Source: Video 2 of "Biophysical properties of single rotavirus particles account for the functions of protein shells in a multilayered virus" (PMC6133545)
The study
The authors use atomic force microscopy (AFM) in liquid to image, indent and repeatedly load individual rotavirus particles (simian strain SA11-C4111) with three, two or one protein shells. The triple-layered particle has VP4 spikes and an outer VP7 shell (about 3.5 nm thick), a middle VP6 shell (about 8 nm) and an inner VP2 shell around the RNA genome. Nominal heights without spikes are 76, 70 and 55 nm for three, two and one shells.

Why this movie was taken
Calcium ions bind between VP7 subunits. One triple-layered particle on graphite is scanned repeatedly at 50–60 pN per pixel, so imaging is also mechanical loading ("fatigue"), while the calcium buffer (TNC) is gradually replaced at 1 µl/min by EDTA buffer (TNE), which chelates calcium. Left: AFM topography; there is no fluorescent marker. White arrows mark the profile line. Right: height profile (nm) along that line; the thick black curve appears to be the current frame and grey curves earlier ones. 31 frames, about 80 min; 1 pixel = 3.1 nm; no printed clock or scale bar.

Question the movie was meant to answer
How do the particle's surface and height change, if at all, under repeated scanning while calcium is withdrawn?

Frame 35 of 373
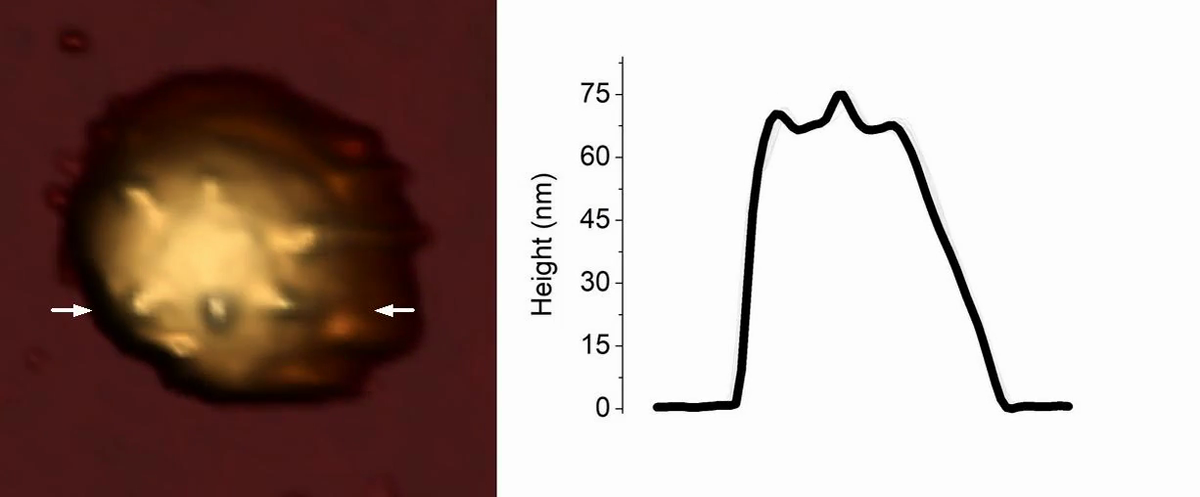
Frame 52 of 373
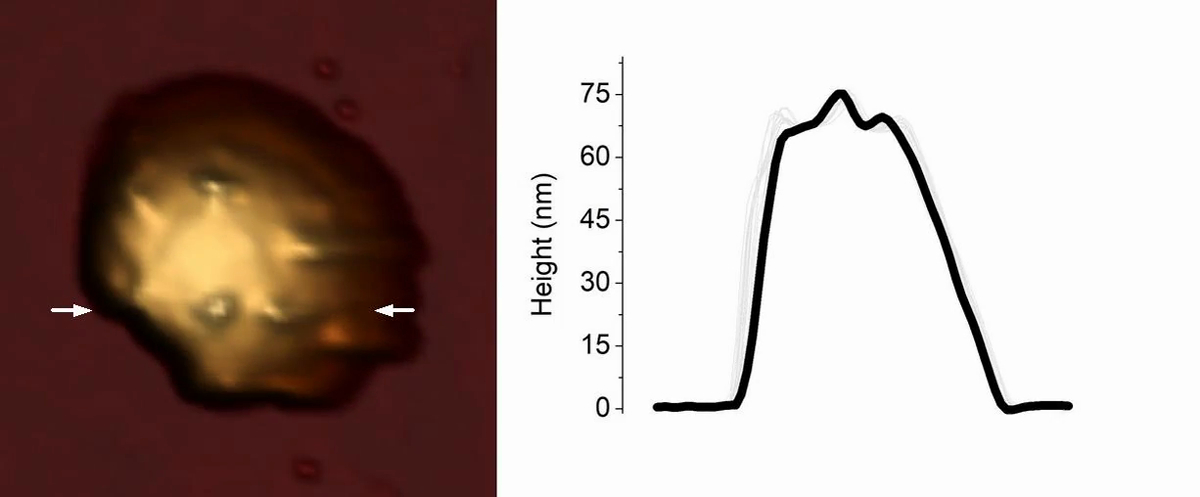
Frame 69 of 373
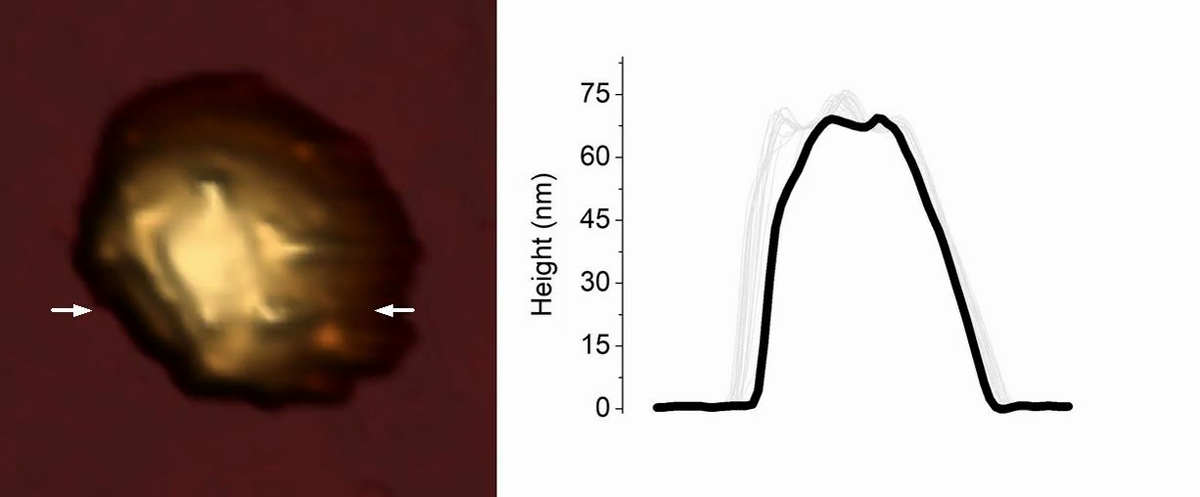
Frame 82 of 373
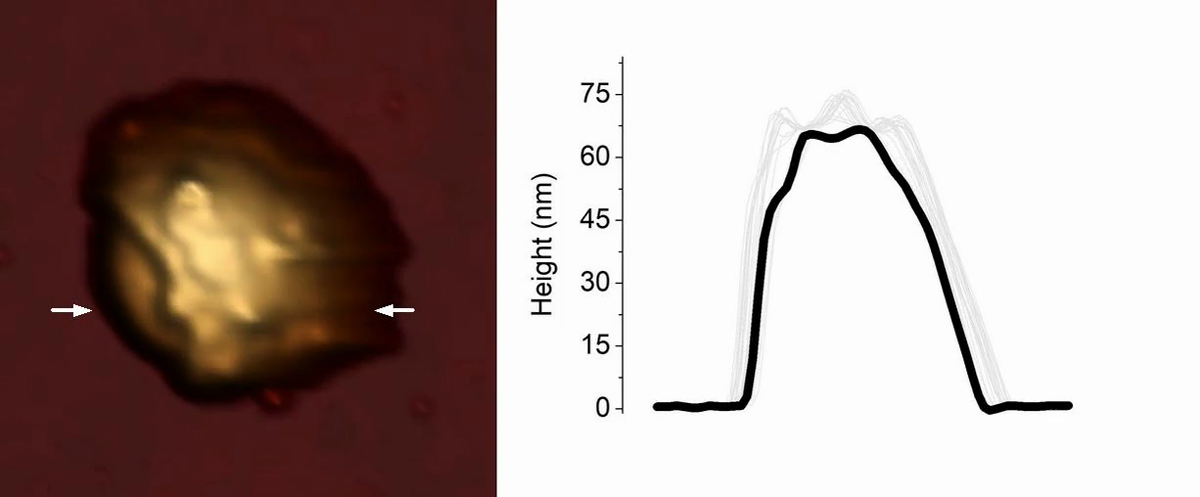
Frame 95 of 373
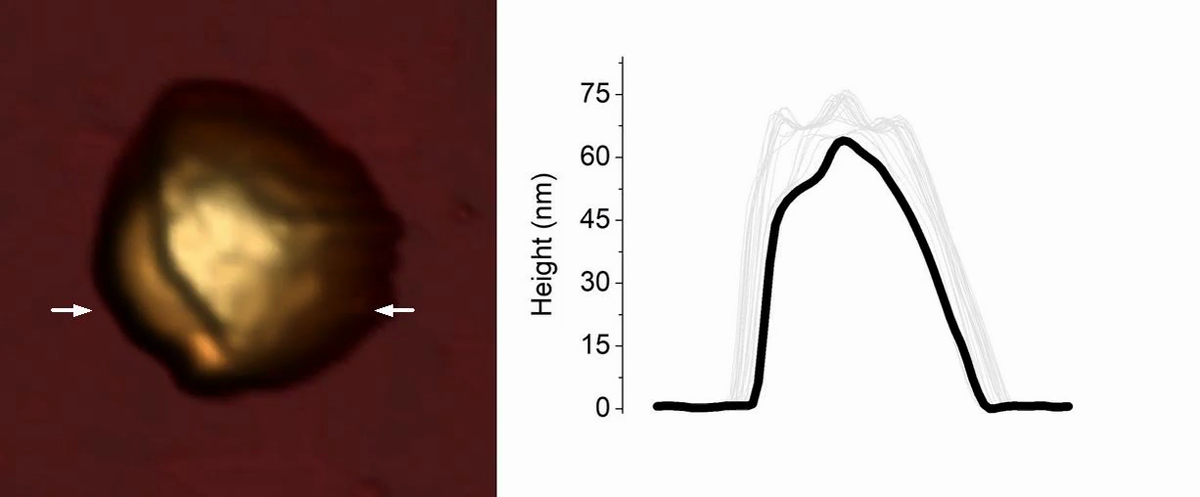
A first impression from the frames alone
One flank fails deeper than VP7 while the cap still has spikes and its old height. Seen: along the profile the flank falls to a shoulder near 50 nm while the cap beside it still reads about 67–69 nm, and other projections still stand. The first step, about 10–12 nm, is far more than one 3.5 nm VP7 layer. Later advances of the terrace do not deepen it. Established: calcium binds between VP7 subunits, so simple chelation predicts loss of VP4 and VP7 down to VP6. Inference: VP7 and VP6 probably left together on this flank, as a composite sheet or with VP6 torn out straight after VP7, so the route was not a clean shell-by-shell uncoating. Lateral tip force, slope or a pre-existing defect could explain it instead.

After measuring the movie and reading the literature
Rotavirus flank loses two shells before cap's one
In the one rotavirus particle filmed while calcium was washed out under repeated AFM scanning, one side was stripped too deep for loss of the thin outer shell alone, probably down to the innermost shell, while the neighbouring top still stood at its old height with spikes; the paper labels this early patch as loss of the outer shell only.

A rotavirus particle has an outer VP7 shell (3.5 nm), a middle VP6 shell (8 nm) and an inner VP2 shell. Removing calcium should take off VP7 with the spikes and leave VP6. One particle was scanned repeatedly as EDTA entered, so every count here is 1 of 1. The file is that sequence looped three times.

Limits first. There are no raw heights, no rotated scan and no EDTA-only control. Step height depends on method: measured above a circle fitted to the final terrace, the cap stands 12.5-15 nm high up to #18 and about 8.9 nm from #23, but fits to each image's own narrow terrace give 6-10 nm in #18-20. A double-layered particle, where the step should be 8 nm, gave values from 2 to 15 nm. So the circle method excludes a 3.5 nm step but cannot alone separate one VP6 layer from VP7 plus VP6.

The observation itself holds. From image #16 (frame 65) the left flank falls to a shoulder near 50 nm, while the cap beside it reads 69-70 nm in #17-18 and keeps spikes. The largest drop on the upper profile is 18-24 nm from #16. It never exceeds 8.9 and 10.9 nm in the two unindented particles kept in calcium.

The strongest evidence is that the terrace does not deepen. Eighteen pixels inside the wall it reads 50.3, 50.0 and 49.8 nm in #18-20, and 48.5-49.7 nm to the end. The paper says the circle at #19 shows VP6 and the circle at #29 shows VP2. Exposing VP2 from VP6 needs about 8 nm; only 1-3 nm is measured. If #29 is VP2, #19 was probably at or near VP2 already. Texture agrees: the final cap is bumpy and the terrace smooth. The paper's Figure 5E plots only the cap, where its 3.5-4 nm steps stand. Its #19 circle may also have meant the shallower cap edge.

Not shown: that VP7 and VP6 left as one sheet. Two edges are visible in #17-22, so VP7 probably receded just ahead of VP6. Why this flank failed is untested; tip load, slope, a defect or calcium loss could each contribute. The cap's later fall may include sinking, since the double-layered cap also sinks.

Loss of both shells beside intact VP7 is already reported after indentation in calcium (Figure 6). What is left as new is one particle, under EDTA at low force, with that depth reached on a flank before the cap lost VP7.

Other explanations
1. The early terrace is VP6, as the paper reads #19, and later drops to VP2. For: own-terrace fits put the #18-20 terrace top at 58-60 nm against about 56 later; the paper's circle may mean the shallow edge. Against: it needs about 8 nm more deepening, and 1-3 nm is measured directly; VP7-only loss would give a 3.5 nm step, and the lowest fit gives 6.2. About 0.12.

2. Local collapse, tilt or whole-particle sinking produces the heights. For: the DLP cap in Video 3 sinks from 54.8 to about 47 nm with no VP7 present, and TLP are strongly deformed on graphite. Against: smooth stable terrace with a sharp edge. About 0.10.

3. Sub-mechanism, VP7 and VP6 leaving as one bonded sheet. For: in #17-18 on the profile line the cap is at VP7 level close to the deep edge with no wide shelf. Against: two-edge staircase nearby. About 0.25 of cases.

4. Sub-mechanism, VP7 first, VP6 soon after. For: the strip between two edges in #17-22; a possible shelf about 4 nm lower on the left flank in #13-16, within the 3.8 nm colour-map error; #15 is 4-6 nm below #14 one image before the deep drop, though a spike sat there. About 0.6; images are about 2.6 min apart.

5. Tip force or a pre-existing defect selects this flank. Not excluded; erosion began there at #11-16. Explains where, not how deep.

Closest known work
Nearest: PMC6133545 (source, opened). Figure 6/Video 6: loss of VP7 and VP6 exposing VP2 with no TLP-to-DLP stage, 'VP6 hardly survives to VP7 removal'. Same: two-layer-deep loss beside intact VP7. Differs: deliberate 40 nm indentation, calcium present, about 100 pN; the authors contrast it with clean VP7-only loss under EDTA. Left as new: in 1 particle, similar depth on a flank under EDTA at 50-60 pN without indentation, before the cap lost VP7.

PMC6258952 (opened, passages): chelating calcium strips VP7 and VP4 leaving an intact DLP; times VP7 loss in cells. Same trigger, no layer depth or mechanical load.

PMC13031453 (AFM review, opened, passages): TMV and lattice fatigue; no rotavirus layer depth in the passages read.

PMC3595926 (adenovirus fatigue, not opened, search abstract only): vertices released, then cracking and core exposure. Same method, different virus.

Searches in checks found no report of flank VP7+VP6 loss under EDTA.

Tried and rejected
Image registration by correlation: regions disagreed by several pixels, so left-edge alignment was used. Colour-to-height map: residual SD 3.8 nm, too coarse for a 3.5 nm step. Normal distance between old and new profiles: 4-13 nm depending on reference image and scale, not decisive. Ideal circular shells: SLP model predicts 45.7 nm and DLP model 56.2 nm at +18 px, and the terrace (49-50) lies between, nearer SLP; the particle is flattened and off-centre. Own-terrace circle fits: 6-10 nm, which does not reproduce 11.5. Video 3 as a ruler for the 8 nm VP6 step: values from 2 to 15 nm depending on fit and image, so it does not calibrate the circle method.

